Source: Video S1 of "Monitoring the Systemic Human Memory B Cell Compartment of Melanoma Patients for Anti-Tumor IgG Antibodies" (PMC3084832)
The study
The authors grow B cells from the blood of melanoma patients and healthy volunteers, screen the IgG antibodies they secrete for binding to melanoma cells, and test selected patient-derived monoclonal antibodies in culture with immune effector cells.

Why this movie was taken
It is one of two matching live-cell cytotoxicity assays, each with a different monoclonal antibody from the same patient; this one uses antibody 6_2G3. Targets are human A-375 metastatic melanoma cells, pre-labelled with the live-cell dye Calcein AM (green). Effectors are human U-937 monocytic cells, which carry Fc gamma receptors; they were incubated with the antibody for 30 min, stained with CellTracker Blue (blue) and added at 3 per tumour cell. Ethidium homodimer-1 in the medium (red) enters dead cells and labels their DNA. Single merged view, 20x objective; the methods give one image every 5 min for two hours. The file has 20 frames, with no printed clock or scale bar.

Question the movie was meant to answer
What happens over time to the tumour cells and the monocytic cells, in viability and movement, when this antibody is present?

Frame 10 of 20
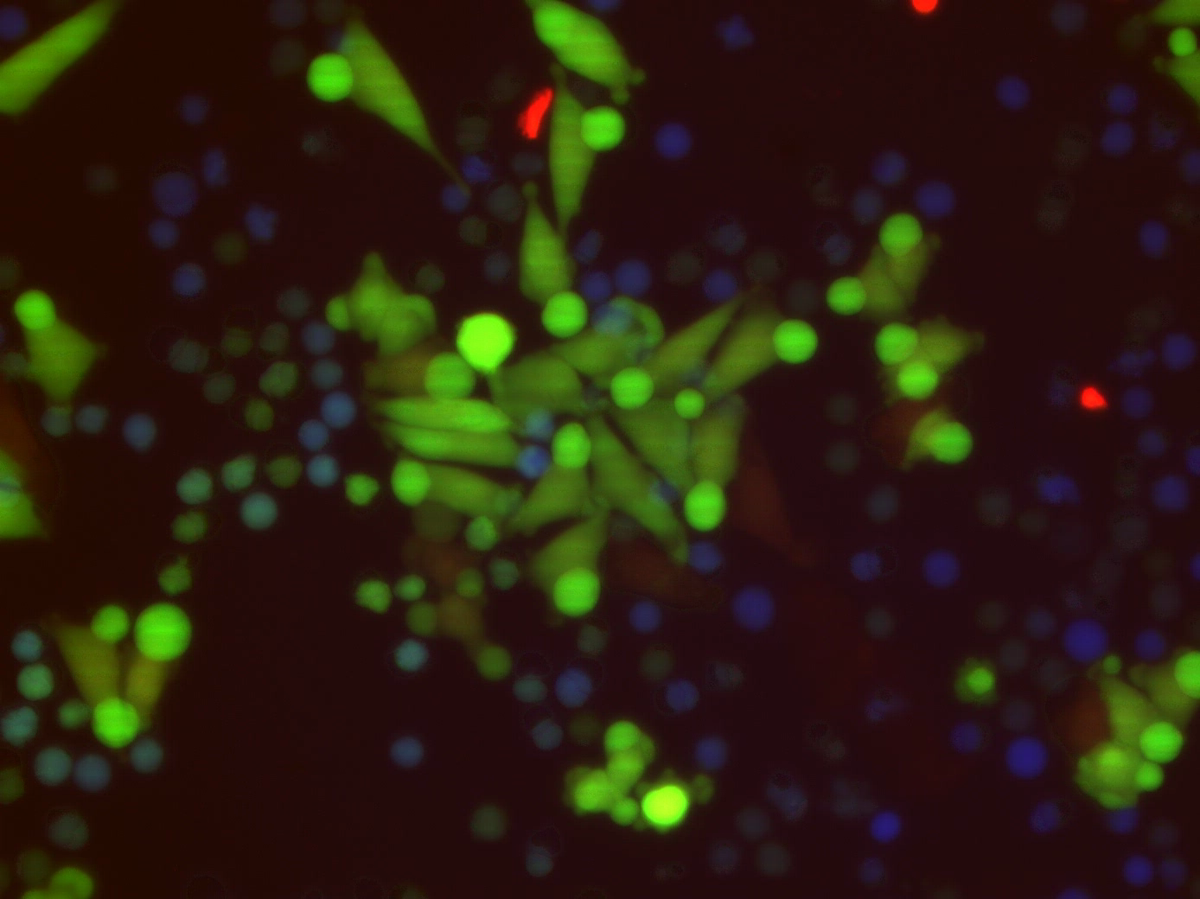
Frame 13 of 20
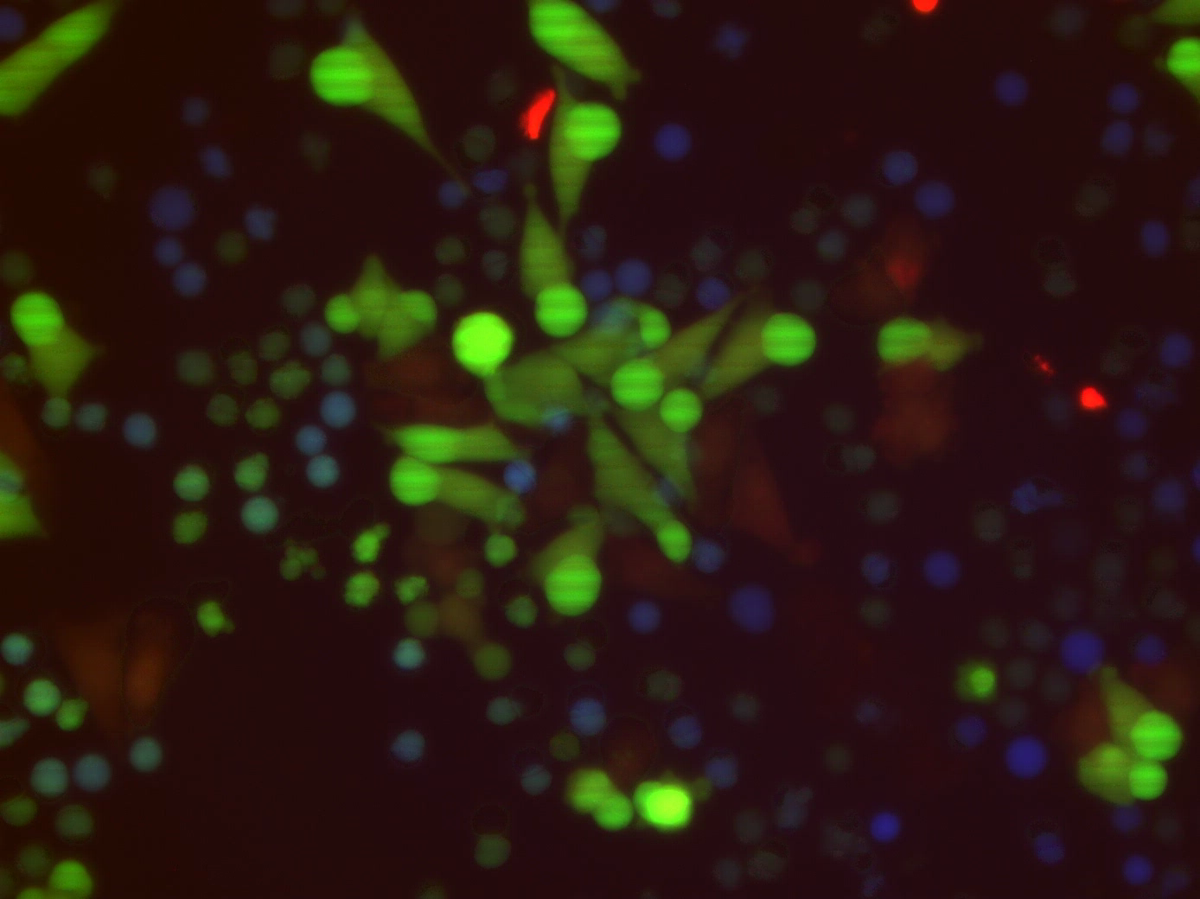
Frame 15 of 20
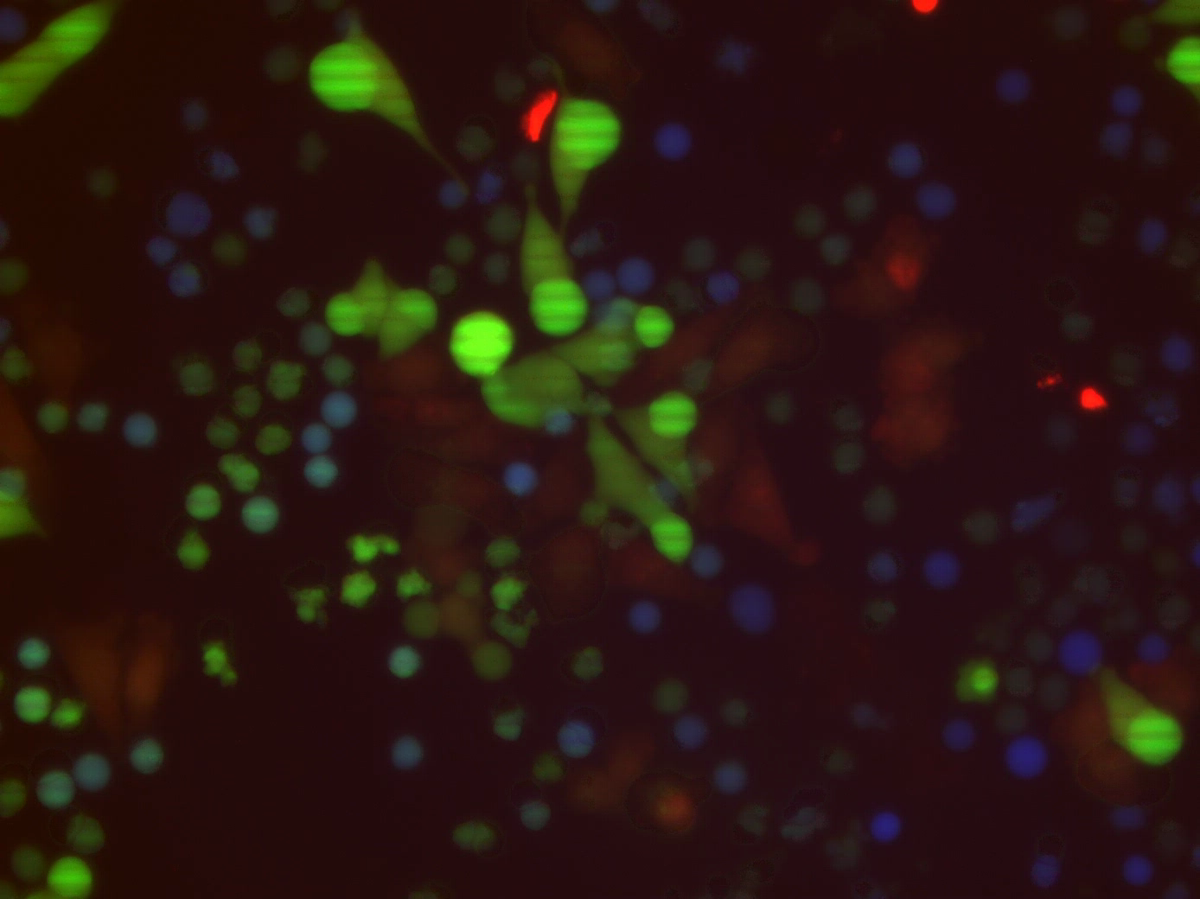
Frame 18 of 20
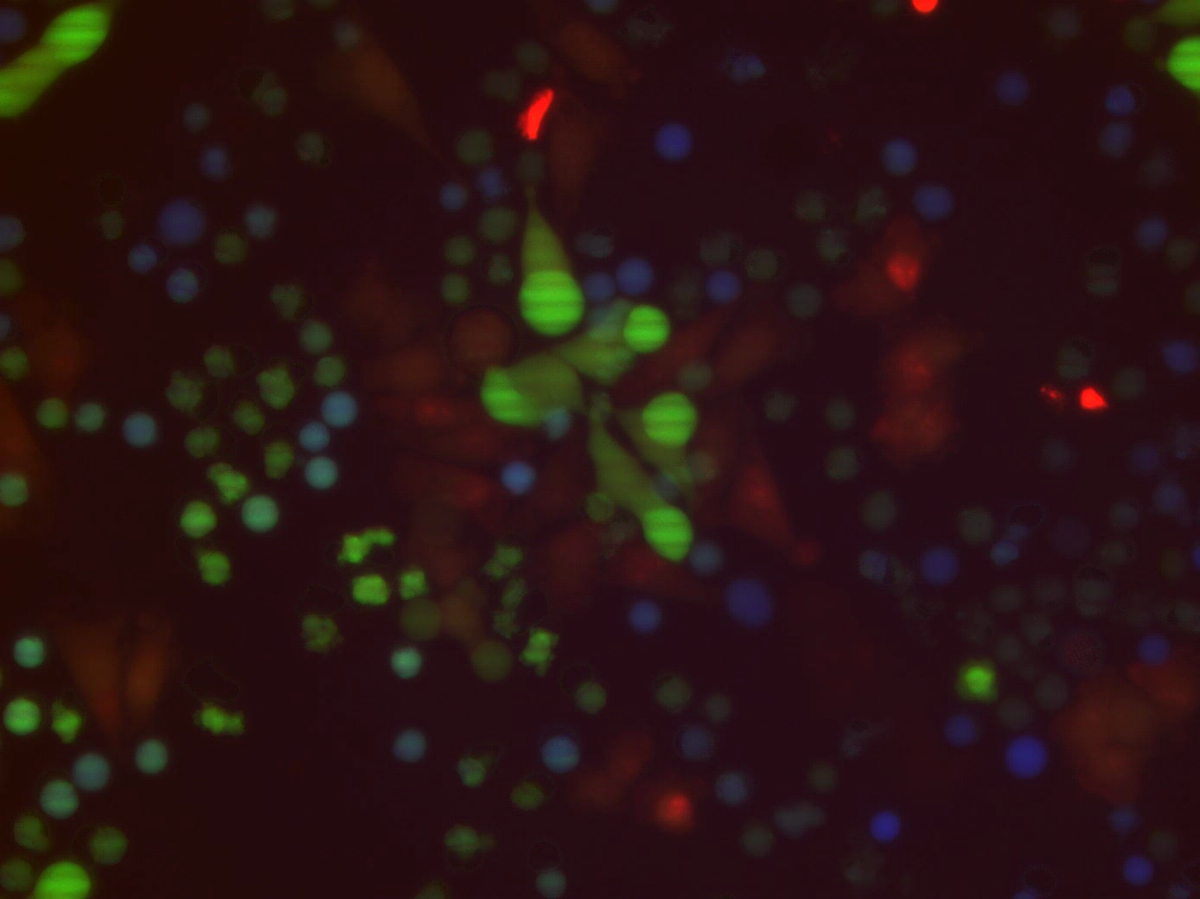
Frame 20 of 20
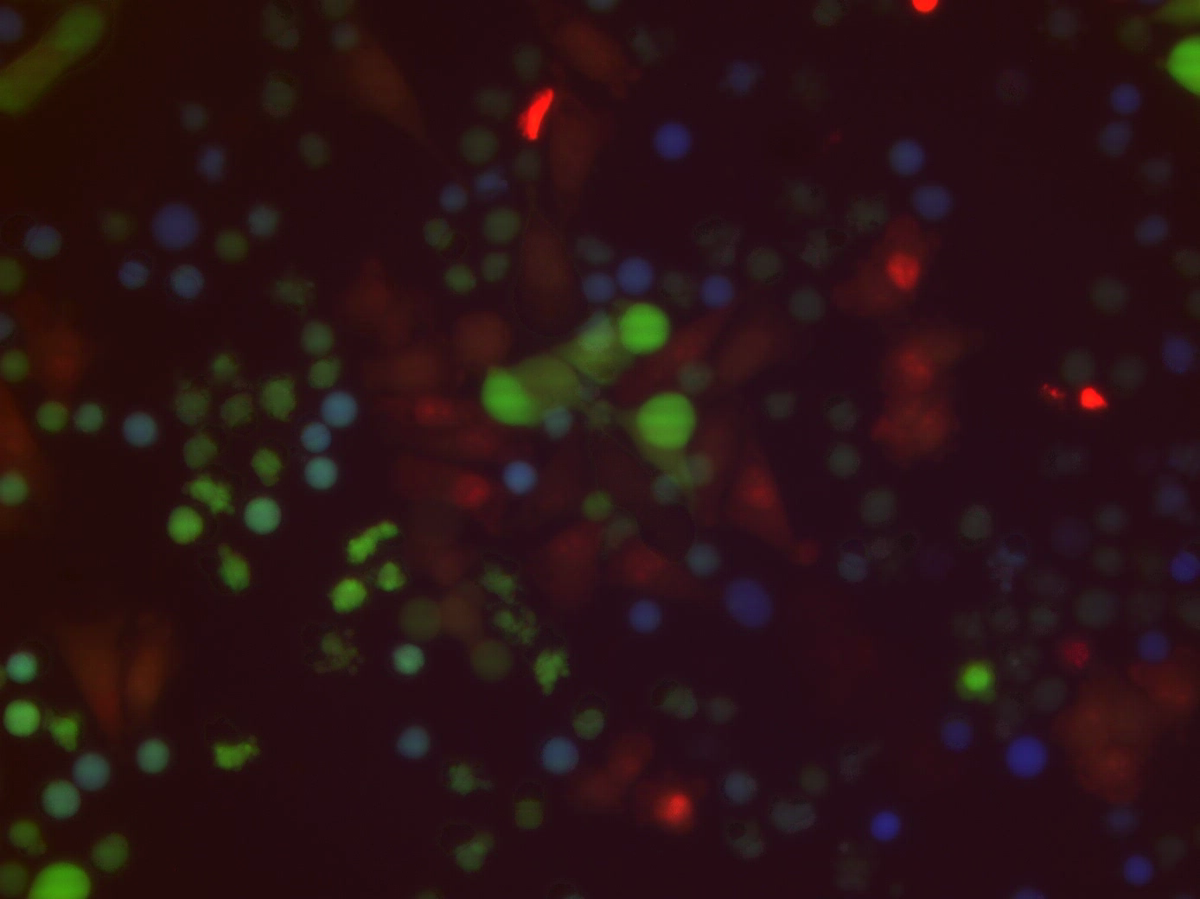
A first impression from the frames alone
One lobed small cell travels a persistent, nearly straight path while its neighbours stay put. Seen: a small, irregular calcein-positive cell moves the same way in almost every frame. By eye it advances roughly half its own diameter per frame and covers several diameters by the end, passing beside the lower-left pair without stopping after the pair has emptied. Round teal cells nearby hardly move, so stage drift or bulk flow would not explain it. Inference: this looks like active amoeboid crawling, so at least one lobed cell is probably alive and polarised rather than just blebbing to death. U-937 cells are usually weakly motile suspension cells, so persistent migration would be notable. It passes a target rather than engaging it, which does not fit antibody-directed attack. The cell could instead be a motile tumour-derived fragment or a different cell type.

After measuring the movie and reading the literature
A "crawling" small cell probably mostly drifts
A small irregular cell that seems to crawl past dying tumour cells travels the same general way as most other loose cells in the field and one loose piece of dead debris, so it is probably carried by a slow drift, although it goes farther than its neighbours and some movement of its own is not ruled out.

What cannot be tested comes first: there are no beads, no block of crawling and no actin reporter, so the absence of active force in this cell is not shown. I also found evidence against my own reading.

The first reader's path is real. One lobed cell is followed in 20 of 20 frames, travels 275 px with net/path 0.89, and passes an emptied tumour pair without stopping. The stage is steady. In frame 1 it is a round, U-937-sized object; it turns green and later grows lobes, so a tumour fragment is unlikely.

The claim that neighbours stay put is only partly right. Within 200 px, 9 of 20 tracks are still, but 10 move more than 30 px, and 9 of those 10 head within 45 degrees of the lobed cell. Across the field in frames 9-20, 43 of 45 other movers go down the image, and 14 of 14 of the farthest do. Two smooth round cells at upper right, checked by eye, travel 263 and 238 px, one at about 21 px per frame over frames 9-16, as fast as this cell. The only loose dead fragment moves 44 px on almost the same heading, then stops beside a stuck dead cell. In Video S2 movers share a different, leftward heading. The cell's protrusion swings around while travel stays down. Together these favour a slow drift that carries weakly held cells and leaves attached ones. Tilt or convection as the cause is inferred.

Against this, the lobed cell moves 194 px in frames 9-20 while no local mover exceeds 65 px. After mean drift is subtracted its residual is 152 px, and 0 of 27 far movers match it, though two reach 132-133. Its speed does not follow the others'. Looser attachment could explain this, but so could some crawling. I put drift as main cause at 75%, drift plus active movement at 18%, and mainly active movement at 7%.

The source paper plots U-937 movement in Fig 7C and D, and most no-contact tracks in its example panel also run down. Passages read do not mention drift correction. Whether drift affects its contact comparison was not tested. Drift imitating directed migration is already described (PMC4334969), and primary monocytes can flutter actively (PMC4848558). Nothing here establishes new biology.

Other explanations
(1) Active amoeboid movement added to drift: about 18%. For: largest residual of 28 far movers, 3x the local movers, changing protrusions. Against: common heading, round cells as fast elsewhere, protrusion not leading.
(2) Active crawling as the main cause, including chemotaxis shared by all free U-937 cells: about 7%. For: it would explain persistence and a shared heading of live cells. Against: the dead fragment (n = 1) and the different heading in S2. The fragment could in principle be carried by an unseen cell; not tested.
(3) Stage drift: excluded in S1.
(4) Path joined from different cells: excluded by eye and by detections in 20 of 20 frames.
(5) Identity (separate question): tumour fragment or another cell type, <5%. In frame 1 it is a round 1069 px2 object with blue 38 and green 26, and green rises to 67 by frame 14. It is dimmer blue than its neighbours and frame 1 has a raised blue background, so U-937 identity is inferred.

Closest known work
Nearest: PMC4334969 (passages opened): background drift can inflate mobility or mimic global directed migration and can be measured from passive particles. Same logic; differs in that it concerns T cells in lymph node tissue by two-photon imaging. What is left as new is only that this paper's Video S1 shows such a shared heading.
PMC4848558 (passages opened): primary human monocytes on plastic move toward fMLP like 'fluttering leaves', about 4 um/min, with shifting protrusions. Similar outline changes; differs in gradient and cell type. It keeps an active component possible.
PMC11068741 (passages opened): amoeboid THP-1 migration in confined VCAM-1 channels; different line and confinement.
PMC3084832 (source, passages opened): tracks U-937 cells, no mention of drift in passages read.
PMC4431811: searched for 'drift' and 'artifact', no match. No paper on unstimulated U-937 motility turned up.

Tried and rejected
Stage shift in S1: negligible. Converging flow (dx against x): not significant, rho -0.16, p = 0.22. Common flow pulses: no per-frame coupling, rho 0.12, p = 0.63. Lobed cells move more than round ones: weak, rho -0.30 with form factor, p = 0.004, but compression ghosts lower the form factor of moving cells, so not used. Another lobed cell moves (26,50) px in frames 15-20 while a lobed neighbour at (372,546) moves 5 px, so lobes alone do not predict travel. Other bright red objects are stuck dead cells in place, except one cut by the top edge near x = 898-925 that is ambiguous; only 1 loose dead tracer exists. The uncorrected S2 heading was replaced. The frame 18 protrusion angle came from 4 pixels and is ignored. Mean drift was estimated from movers chosen for moving far, so the residual test is rough.

